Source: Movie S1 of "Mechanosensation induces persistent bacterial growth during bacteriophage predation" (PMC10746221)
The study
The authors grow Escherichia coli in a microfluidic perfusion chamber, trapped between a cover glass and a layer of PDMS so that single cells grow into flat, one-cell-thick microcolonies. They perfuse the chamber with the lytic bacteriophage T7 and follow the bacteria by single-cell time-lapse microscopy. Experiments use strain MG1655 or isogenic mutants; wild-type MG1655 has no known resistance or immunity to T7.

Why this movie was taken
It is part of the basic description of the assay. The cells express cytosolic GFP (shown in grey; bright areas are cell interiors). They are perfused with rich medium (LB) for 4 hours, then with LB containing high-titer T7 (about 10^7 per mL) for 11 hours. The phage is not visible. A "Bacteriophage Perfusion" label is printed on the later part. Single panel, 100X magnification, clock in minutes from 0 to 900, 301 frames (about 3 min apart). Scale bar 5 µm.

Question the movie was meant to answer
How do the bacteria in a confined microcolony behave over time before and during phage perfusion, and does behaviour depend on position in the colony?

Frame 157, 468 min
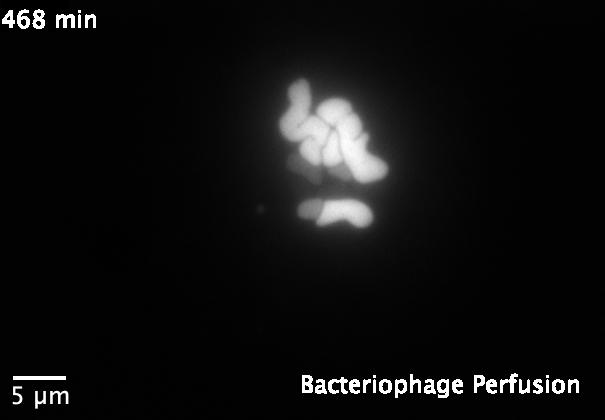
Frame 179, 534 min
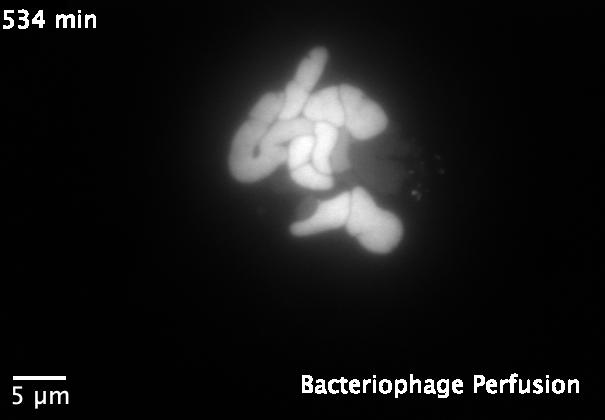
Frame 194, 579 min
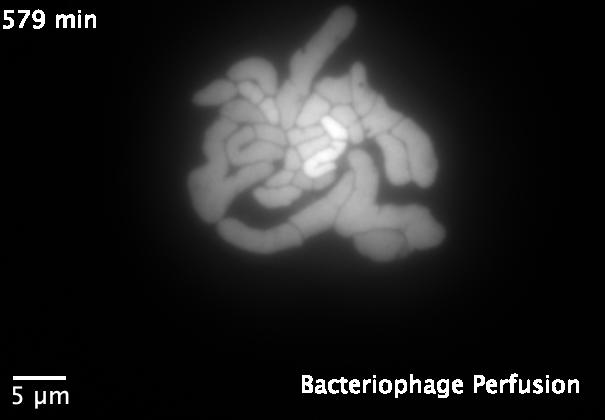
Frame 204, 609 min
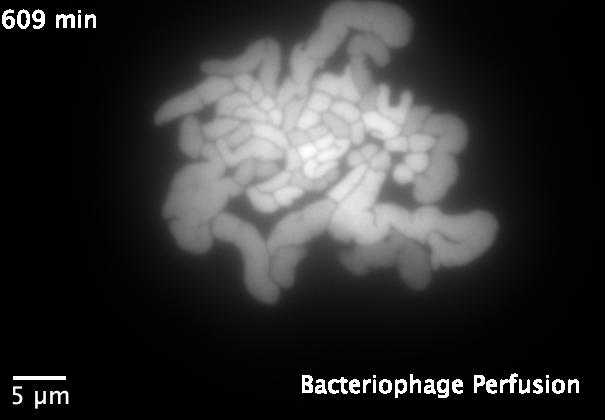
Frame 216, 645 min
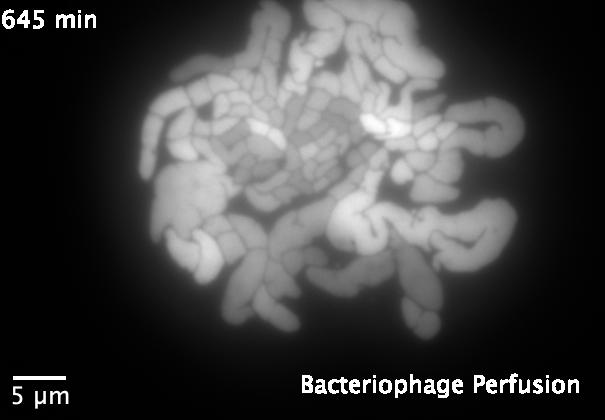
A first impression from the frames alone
Protection from T7 passes through several generations, then fails in most of the clone. The last abrupt loss of the first attack is at about 384 min. The survivors then enlarge and divide under continuous phage. Apart from one flank that dies at 516-534 min, they multiply for about 200 min with no clear burst, many T7 latent periods. Abrupt losses then resume at 735-738 min and run to about 798 min. A stable resistance mutation shared by all survivors predicts no second collapse, and chance escape predicts no long burst-free growth. A heritable but reversible state, such as an altered envelope, fits both phases. Phage mutants that overcome resistance, or several genotypes mixed in one clone, remain possible.

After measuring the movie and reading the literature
Temporary phage protection, already plotted by the authors
In one filmed colony a few bacteria survive a first virus attack, multiply about four doublings in area while virus keeps flowing in, and then most of the regrown colony is lost, which the source paper already plots and explains as temporary protection by a squeeze-induced slimy coat.

No lineage, capsule, genotype or phage-titre test is possible on this movie, so inheritance and cause remain untested.

What is seen, in one colony, is two collapses with growth between them. Bright area falls from about 105,000 to 6,000 pixels, regrows to 132,000 by 717 min, and drops to about 30,000 by 835 min: about 4.4 area doublings, at 47-66 min each through 600 min against 35-41 min before phage. Abrupt losses come at 384 min, once at 519 min, and then from 738 to about 804 min, with small ones later. Two other signals are stage jumps.

The reader's description needs three corrections. The survivors are several cells, and one of them fades and vanishes during the quiet period while its neighbour grows. The second decline begins well before 735 min: 58 of 264 patches lose over 30% of their brightness at 612-675 min, against 0 of 115 and 1 of 180 in the first growth. And this fading is central, 51 of 87 deep and 0 of 87 edge patches, whereas the first attack runs from edge to centre. The later bursts hit deep and edge alike. Brightness is probably rescaled in each frame, growth slows at 600-680 min, and mild core dimming also occurs near phage onset, so the fading may not be phage killing.

A reversible protected state is the source paper's own reading. It says these colonies undergo repeated lysis and growth, remain susceptible, and are temporarily immune while growing. Fig 1C shows two waves in 3 of 3 colonies, one matching this movie. Its mechanism is compression, Rcs signalling and capsule: no persistence without capsule export, more in rcsC137, no virions on persisters. A shared stable mutation is therefore unlikely. Inheritance is not shown: compression is continuous, and surviving neighbours share position. Evolved phage, mixed genotypes or altered phage delivery cannot be excluded in one colony.

In Movie S2, 21 of 29 regions at least doubled after killing; 14 of the 21 then fell below half of peak, and 3 did not decline appreciably. So failure is common but not universal within 3 h.

Related cases are known: T4 survivors whose progeny partly lyse, and P22 immunity inherited for generations, diluted and lost.

The finding is real but published with this movie. The only leftover is the central onset of the second decline, from one colony with relative intensities. Several colonies imaged at fixed scaling with a death dye and capsule stain would test it.

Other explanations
Not mutually exclusive.
1. Protection truly inherited and diluted by growth: 10-15% as an essential component. For: neighbouring blocks survive together at 822-900 min. Against: shared position; no lineage test.
2. One stable resistance mutation shared by all survivors: <3%. Against: second collapse, persistence frequency, delta-wza result.
3. Mixed genotypes, with a resistant minority alive at 900 min: about 5%. Not excluded here; frequency argues against.
4. Phage that overcame the protection: about 5%. Against: similar second collapse at 11-13 h in 3 of 3 plotted colonies, though these could share one phage population. No phage sequencing in the text read.
5. Change in phage delivery between 400 and 730 min: about 10% as contributor. For: near-synchrony across colonies. Against: the 519 min loss, and the paper's capsule and adsorption results.
6. Crowding, starvation, bleaching or display scaling as cause of the early central fading: about 30%; <5% for the abrupt losses. For: slower growth at 600-680 min, mild core dimming at 225-255 min. Against: at a comparable colony size before or near phage onset only 1 of 180 patches lost over 30%, against 58 of 264 later.

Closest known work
PMC10746221 (opened), the nearest: same movie, same two waves, same temporary-protection reading. Left over: no lineage test and no mention found of the central onset of the second decline.
PMC8509860 (passages opened): single E. coli under T4 in a mother machine survive by phenotypic resistance (low OmpC); some divide and some progeny later lyse; outflow remains sensitive. Different phage, mechanism and geometry.
PMC4697819 (passages opened): P22-free Salmonella lineages are immune for several generations through inherited, diluted factors and are then infected. Closest for inherited-then-lost protection; temperate phage, phage-encoded factors.
PMC9547521 (passages opened): review of phenotypic resistance, including receptor masking for T7.
PMC9797572 (passages opened): genetic coevolution of E. coli and T7 on plates; background for rivals 3 and 4.
PMC12753057, PMC6625227, PMC4652898 (search openings only): colanic-acid and phase-variable resistance.

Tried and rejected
Repeated frames: none. Losses at 402-405 and 588-591 min: stage jumps, not deaths. Fading as clean phage-death marker: not accepted alone, because display is probably rescaled and slope maps show mild core dimming at 225-255 min; the patch count shows that the later fading is far stronger than in the first growth. The 552-582 min slope map was set aside because its median went negative; the patch count for 552-612 min finds 0 of 109. Inside-out order for the burst phase: not supported. Positive control: the loss measure recovers the first attack and its outside-in order. Search for a Bacillus phage-tolerance response: nothing relevant. Supplement pictures: could not be displayed.

